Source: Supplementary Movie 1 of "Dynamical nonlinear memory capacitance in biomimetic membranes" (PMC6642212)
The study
The authors work with a cell-free model membrane. Aqueous droplets (about 200 nL each) carrying DPhPC lipid, 500 mM KCl and 10 mM MOPS (pH 7) sit in oil on wire-type silver/silver chloride electrodes. The authors study the contact between two such droplets, and how its geometry and electrical behaviour depend on the oil and on applied voltage.

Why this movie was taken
It documents the assembly step in decane; companion movies use hexadecane and squalene. The methods describe bright-field imaging from below on an inverted microscope with a 4x objective. There is one panel and no fluorescent marker; grey level is transmitted light. The two large round outlines are the droplets. The electrodes are described as ball-ended wires (about 125 µm diameter) coated with agarose gel; the frames carry no labels, so matching the dark shapes inside the droplets to them is unsure. Playback is stated to be real time; no clock or scale bar is visible in the two frames checked.

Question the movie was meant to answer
What happens to the two droplets, and to the region between them, during assembly in decane without applied voltage?

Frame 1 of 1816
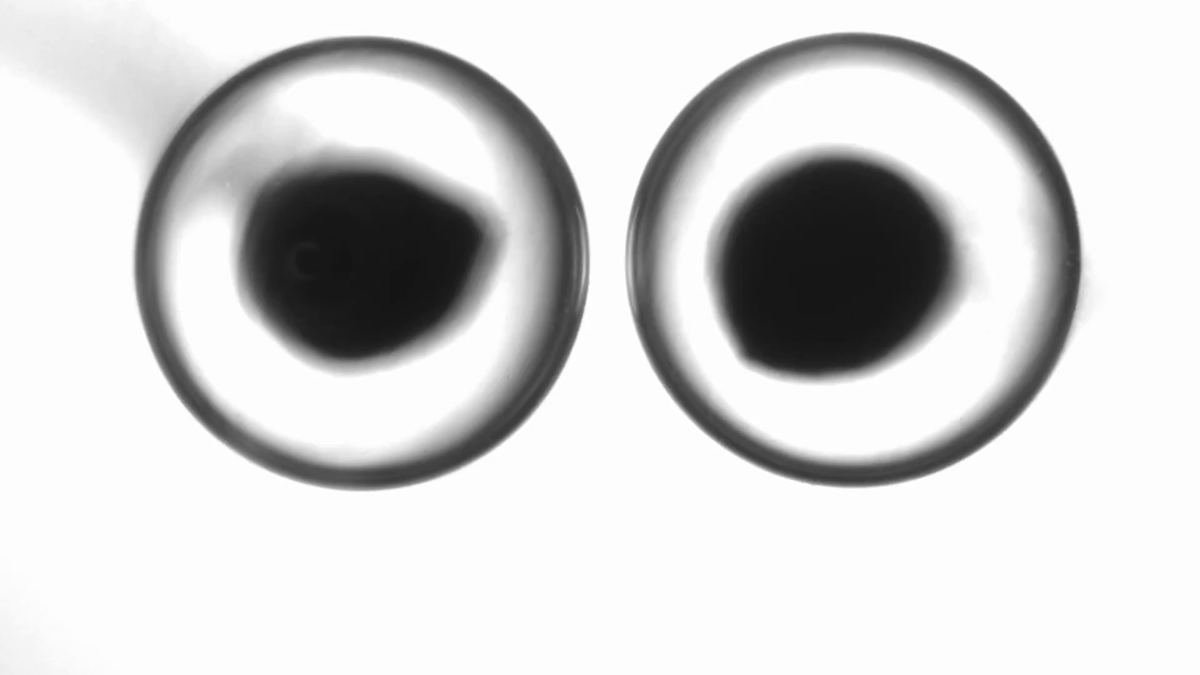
Each aqueous droplet is a cell-free compartment of buffered KCl whose DPhPC lipid should adsorb to the oil interface as a monolayer, heads in the water and branched tails in the decane. In such systems, when two coated droplets are pressed together, the oil between them drains, and the monolayers can adhere tail to tail into a bilayer a few nanometres thick that mimics the insulating core of a cell membrane. Adhesion flattens the contact until bilayer tension balances the two monolayer tensions, which sets the contact angle. Decane is known to stay partly dissolved among the lipid tails, giving a thicker, less adhesive bilayer than larger oils such as squalene. The movie tests how this contact develops without voltage.

For now there is no membrane: the droplets are still apart, each with a complete, nearly circular outline and no flattening on the facing sides, so interfacial tension alone shapes them. If each is a 200 nL sphere, about 0.7 mm across, the decane gap is roughly 60 µm, thousands of times a bilayer's thickness. The monolayers are too thin to see, so their packing is unknown. The dark bodies inside are probably the electrode tips, although they look wider than the stated wire balls.

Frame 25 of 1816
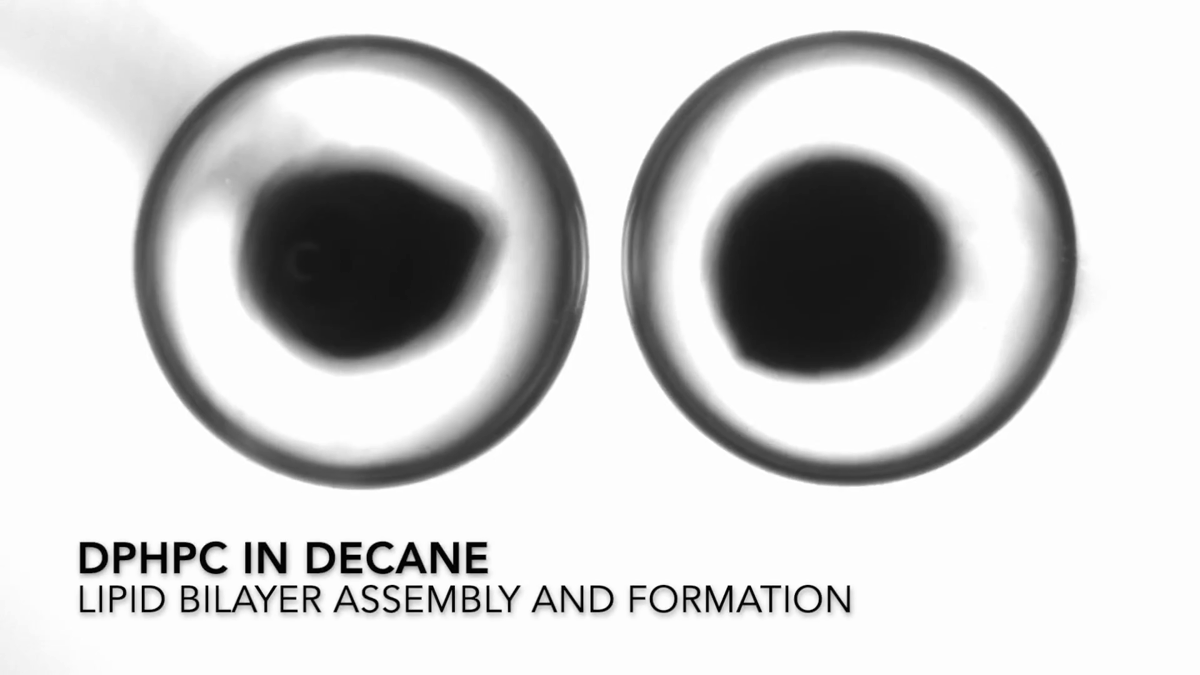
The droplets have begun to close on each other, but they are still separate compartments and no bilayer exists. One droplet shifts toward its neighbour by only a few micrometres, late in the interval, while the other stays almost still. The gap therefore narrows slightly, to perhaps 55 µm if the droplets are 200 nL spheres.

The dark body inside the moving droplet travels with its outline, which suggests that an operator is moving the electrode and the droplet is carried along by it; slow drift in the oil could look similar over so short a step. Attraction between the monolayers is an unlikely cause, because van der Waals forces between such films act over tens of nanometres. Both facing surfaces keep their curvature, so the intervening decane is not yet resisting the approach enough to flatten them. DPhPC may still be adsorbing and packing at each interface, but bright-field cannot show that.

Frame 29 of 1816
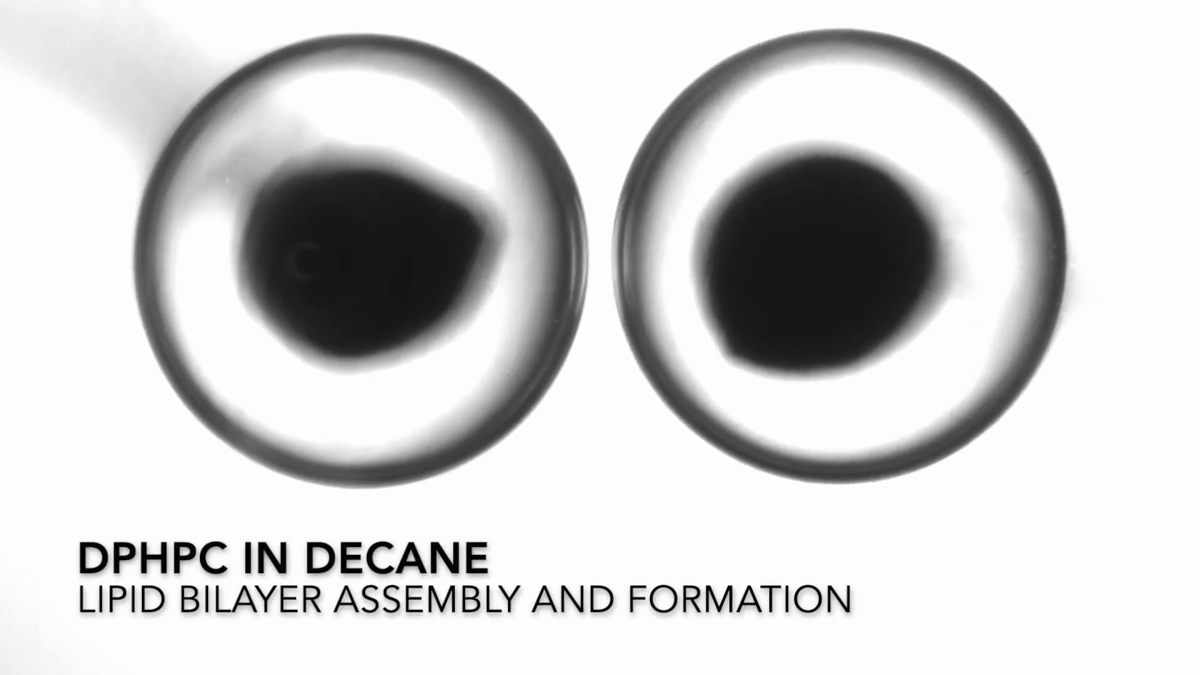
The droplets are still two sealed compartments, but the approach has sped up. The moving droplet advances by about 15 µm in four frames, against a few micrometres over the previous twenty-four, and its neighbour stays put. On the same size assumption, the decane gap shrinks to about 40 µm, still far too wide for the monolayers to interact.

The dark body travels with the outline and perhaps slightly ahead of it on the leading side. Together with the sudden acceleration of only one droplet, this makes the drift I allowed earlier less likely: the electrode is probably being driven and is pulling its droplet along.

Both outlines stay round. Lipid-covered water–oil interfaces typically have tensions near 1 mN/m, and decane is thin, so viscous drag at this speed should be far too weak to deform them. Decane must be flowing out of the narrowing gap, but without flattening the facing surfaces; film drainage and adhesion have not begun.

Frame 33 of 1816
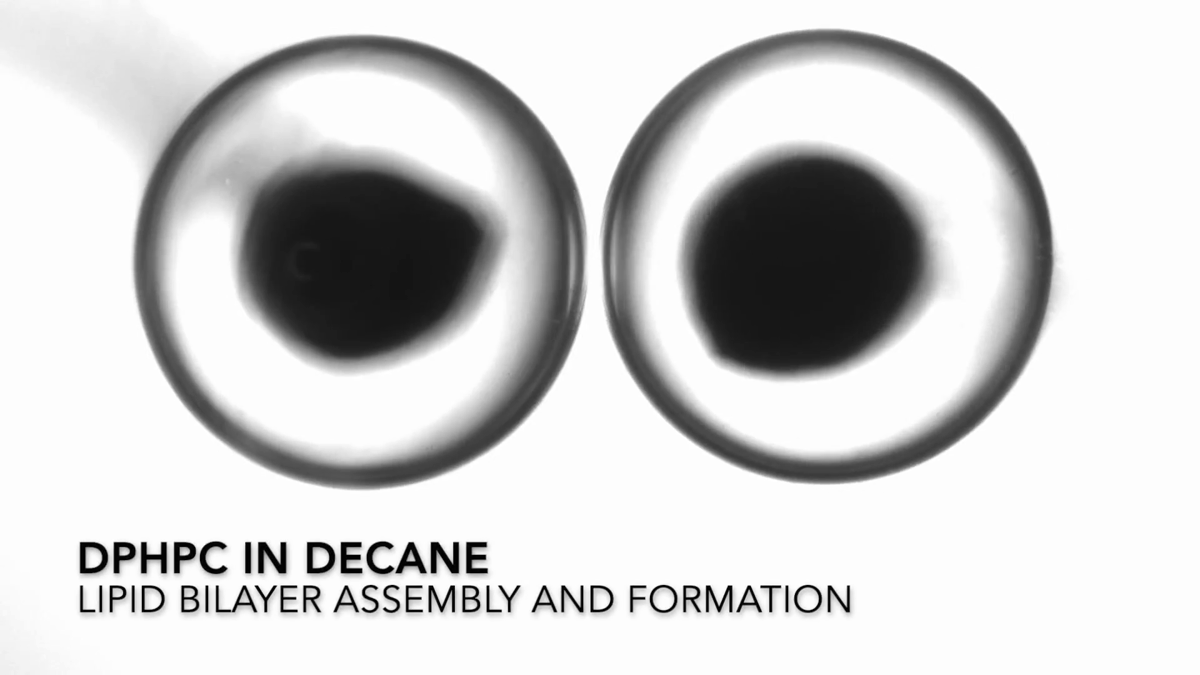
The droplets remain separate compartments, and the approach now looks stepwise. The driven droplet advances by roughly 22 µm and then almost stops. Its dark body and outline shift by the same amount, so droplet and electrode move as one; this burst and pause fits hand-driven positioning better than drift or attraction.

The neighbour does not give way: its whole outline and its dark body both stay put, so the advance is taken up entirely by the oil. The decane gap falls to about 18 µm on the same size assumption, still thousands of bilayer thicknesses. The facing rims begin to look slightly altered, but each droplet now refracts light passing beside the other, so this need not be flattening. At this distance decane can still leave sideways without pushing measurably on either droplet, interfacial tension still sets the round shapes, and the lipid monolayers remain too far apart to adhere. No bilayer has begun to form.

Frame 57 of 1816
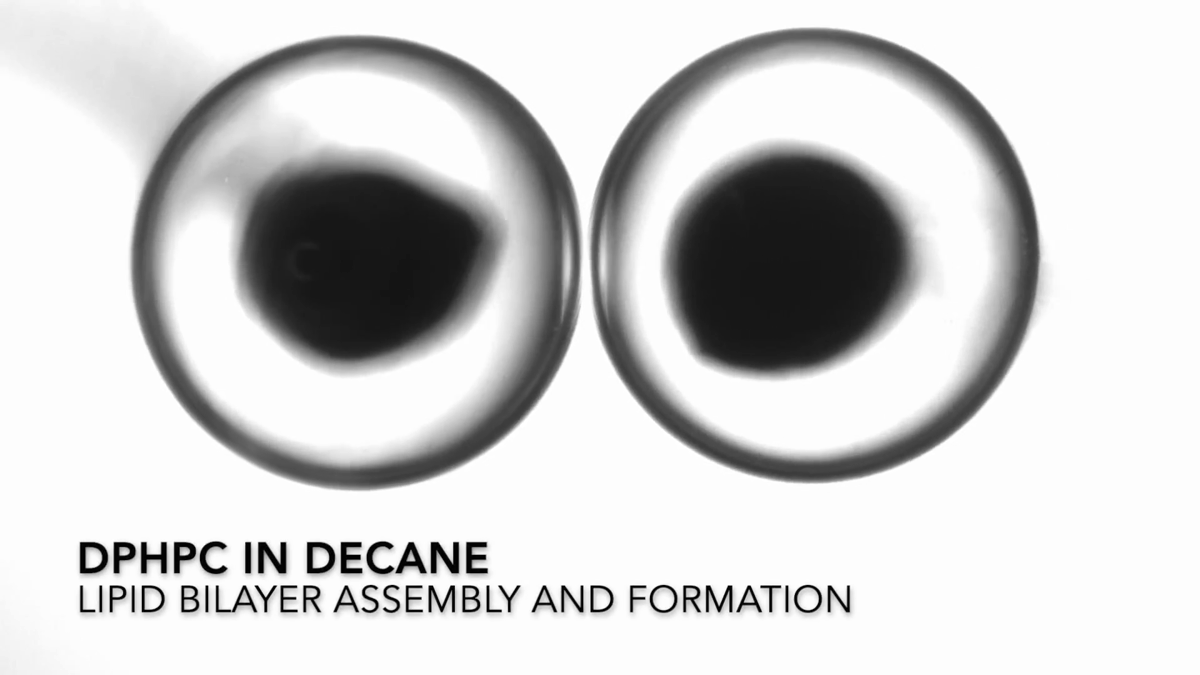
The two compartments now meet mechanically. After a long pause the driven droplet makes another step of about 22 µm, mostly at the end of the interval, with its electrode leading by several micrometres. During the pause the gap shrank only slightly, so the monolayers were not drawing together on their own.

The fitted circular outlines, which were about 18 µm apart, end practically touching. Just as they come within about 8 µm, the neighbour starts to yield: its outline retreats by about 4–5 µm while its dark body stays put. That timing suggests that decane squeezed out of the narrowing gap is pressing on this droplet, which can slide on its electrode; adhesion would pull it the other way.

A pale strip still shows between the dark rims. It cannot be read directly as oil thickness, because the curved rims refract light and the strip remains bright where the fitted outlines meet. How much decane is left is therefore unknown, and nothing here indicates that lipid tails have met.

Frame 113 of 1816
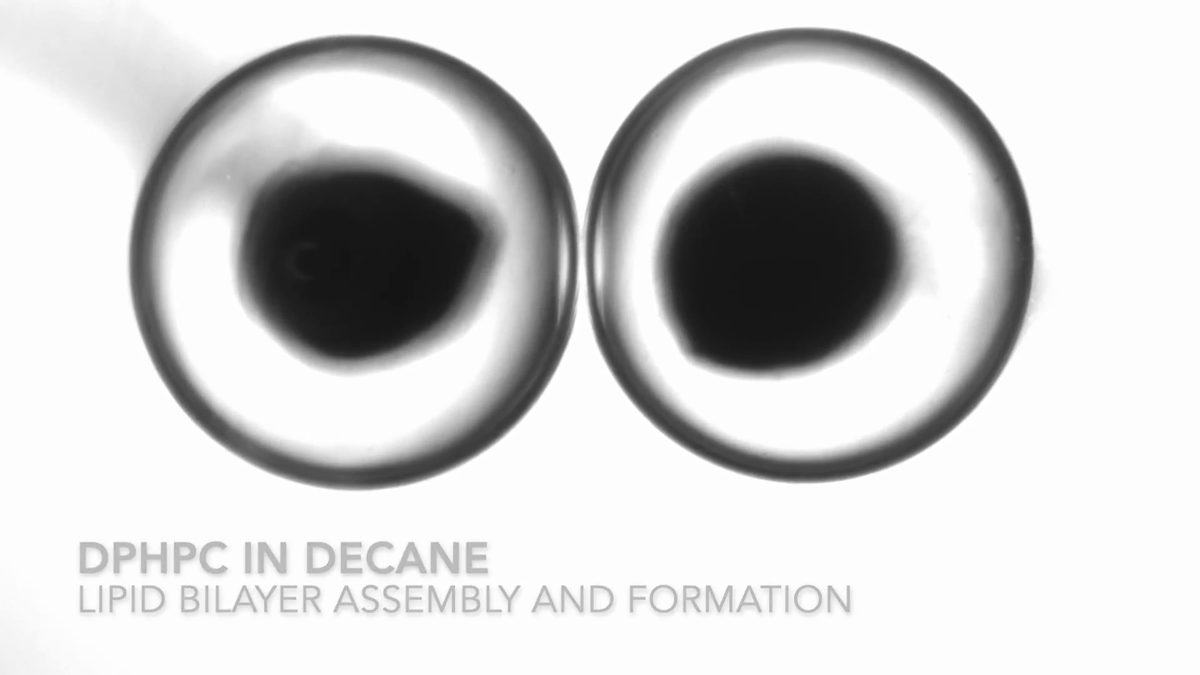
The driven droplet finishes its last step and presses against its neighbour. Early in the interval its electrode advances by roughly 15 µm and its outline by about 11 µm, while the neighbour's outline slides back by about 6 µm around its stationary electrode. The circles fitted to the free sides of the two droplets now overlap by several micrometres, so the facing sides are probably flattened by about 3 µm each, too little to see by eye. A difference in height could mimic a small overlap, but the neighbour's retreat as the outlines met favours real contact.

Both droplets then hold this position relative to each other, apart from small shared swaying. The neighbour neither springs back nor is drawn in, as expected if it rests loosely on its electrode.

The compartments stay intact, so the interfaces are kept apart, presumably by a thin decane film squeezed between two DPhPC monolayers. The pale strip between the rims is mainly refracted light and does not give the film's thickness. Further thinning and lipid packing would both be invisible here.

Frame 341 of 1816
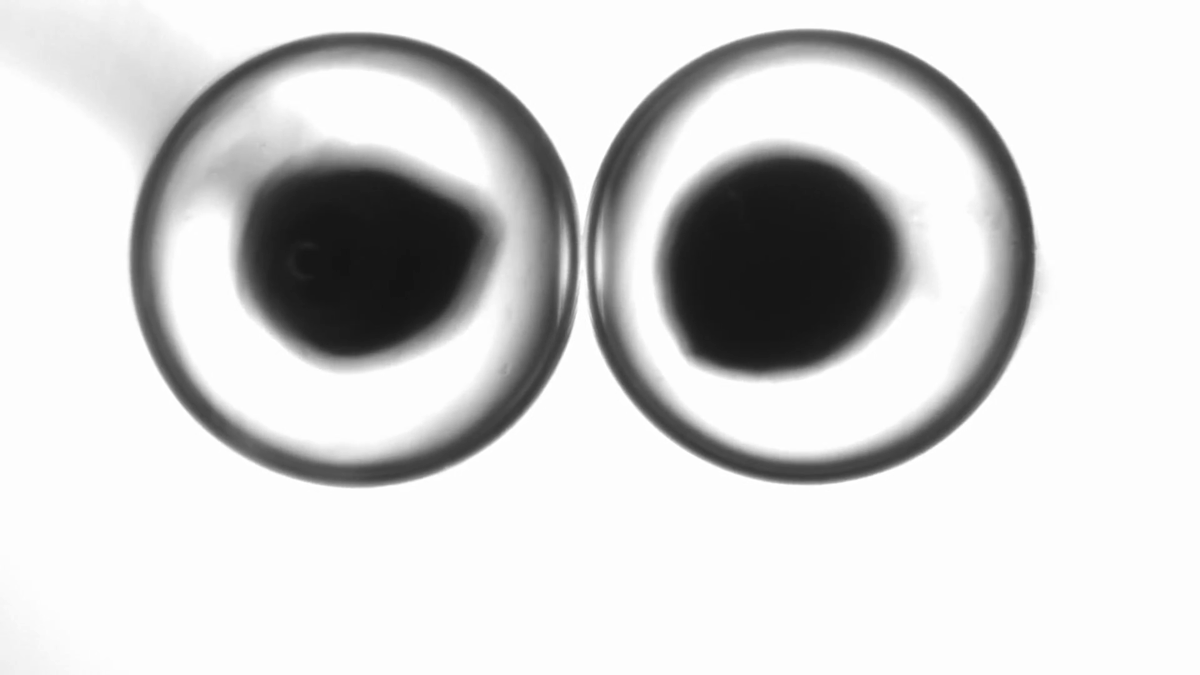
The system rests: two intact compartments stay pressed side by side, with no sign that their monolayers have joined. The fitted outlines still overlap, by about 1 µm less than before. The droplet with the tapered dark body drifts a few micrometres across the line joining the pair, together with its electrode; its neighbour shifts less. Both outlines also sway together along the line joining them, rhythmically and by a few micrometres, while their electrodes barely move. The same shared sway was present before the droplets met, so it is probably slow sloshing of the oil around loosely held water.

Contact alone therefore does not start assembly. The monolayers are probably still held apart by a thin decane film, and such a film drains more and more slowly as it thins, because the oil must escape sideways through an ever narrower gap.

The pause may also let DPhPC pack: in similar systems droplets are incubated for minutes so that a monolayer can form before contact [PMC6283991]. The absence of fusion despite contact suggests that the interfaces are already reasonably covered.

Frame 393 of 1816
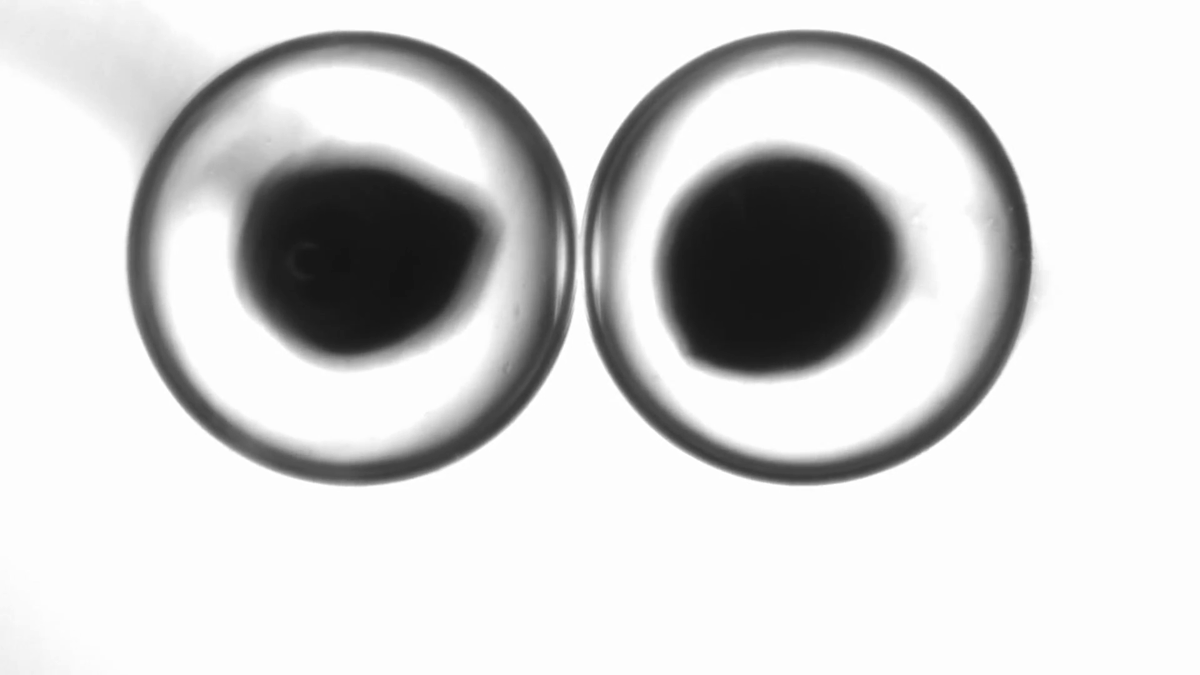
The pair is still at rest before assembly: both compartments stay intact, pressed side by side with the same small overlap of their fitted outlines, and nothing shows that the monolayers have joined. The two outlines end about 5 µm away from where they began, in the same direction along the line joining them, while their electrodes move much less. This is one phase of the shared rhythmic sway, which repeats about every 35 frames, and so no lasting displacement; water is carried back and forth around loosely fitting electrodes, probably by slow oil movement. Adhesion would instead bring the droplets closer together.

The spacing is unaffected by the sway, so the two droplets behave as a pair moved by the same flow. The continuing stall fits a thin decane film that still separates the lipid tails and drains too slowly, or over too small a distance, for transmitted light to show it. Further DPhPC packing during this wait is possible but equally unseen.

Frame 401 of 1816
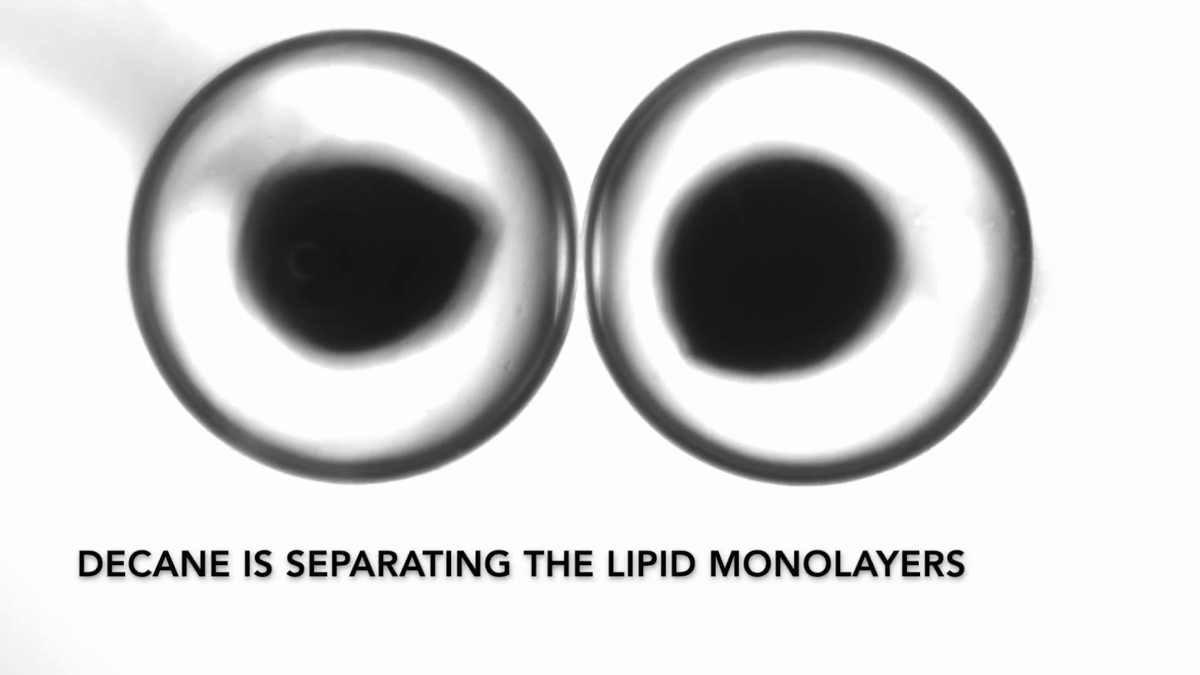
The two compartments do not visibly change in their contact, and no bilayer has formed. The droplet with the tapered dark body shifts about 3 µm across the line joining the pair, with its electrode; its neighbour and the spacing stay the same to within about a pixel.

The authors' caption, which appears now, says that decane is separating the lipid monolayers. This agrees with a film of oil held between two droplets that are already pressed together, though it is the authors' interpretation and the monolayers themselves remain unseen. It does not give the film's thickness, and the pale strip between the rims cannot supply it, because that strip is largely refracted light. What probably has to happen next is for this oil to drain sideways until the lipid tails come within nanometres; neither drainage nor attraction is visible yet.

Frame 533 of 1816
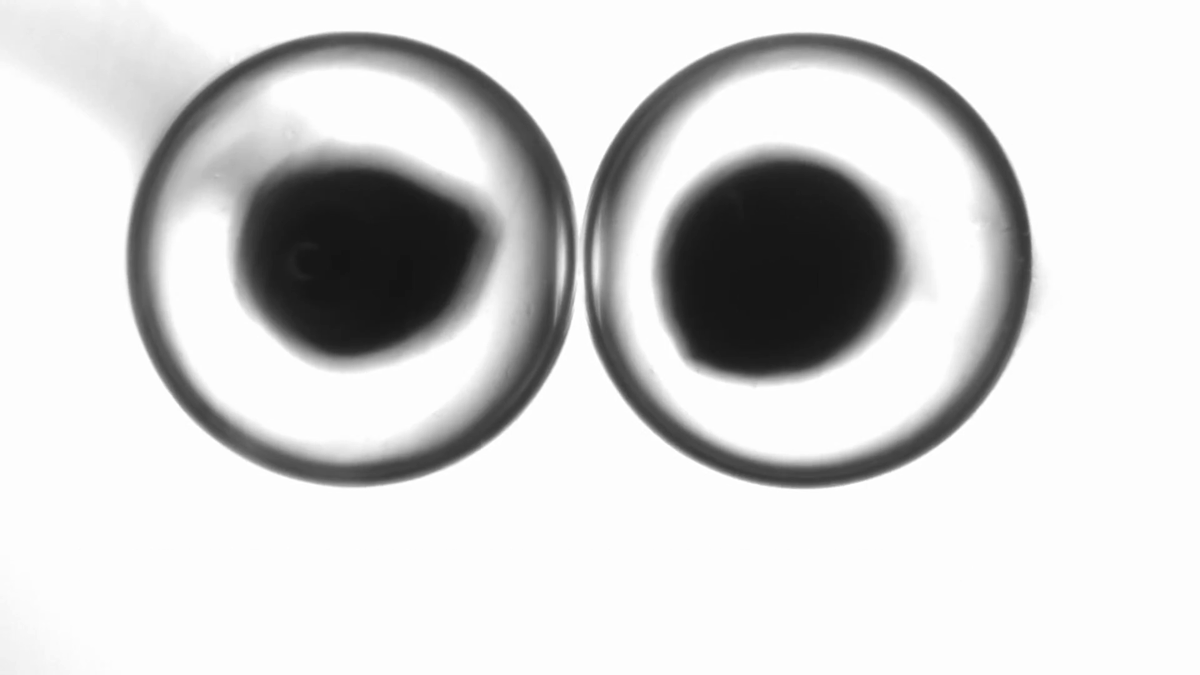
The system is still waiting: two intact compartments stay lightly pressed together, and the grey level along the middle of the contact does not change, so there is no sign that the decane film has given way to a bilayer. Both droplets and their electrodes shift by a few micrometres across the line joining them, which probably reflects vibration of the stage or electrodes, and the spacing holds to within a micrometre. The shared rhythmic sway along that line also continues.

Neither droplet visibly changes in diameter, so little water is being lost to the oil or exchanged between the compartments. The authors' caption disappears during this interval, but the droplets do not change with it, so its removal does not mark drainage. The continuing stall fits a thin film that the light contact pressure drains only slowly. Lipid packing may continue unseen.

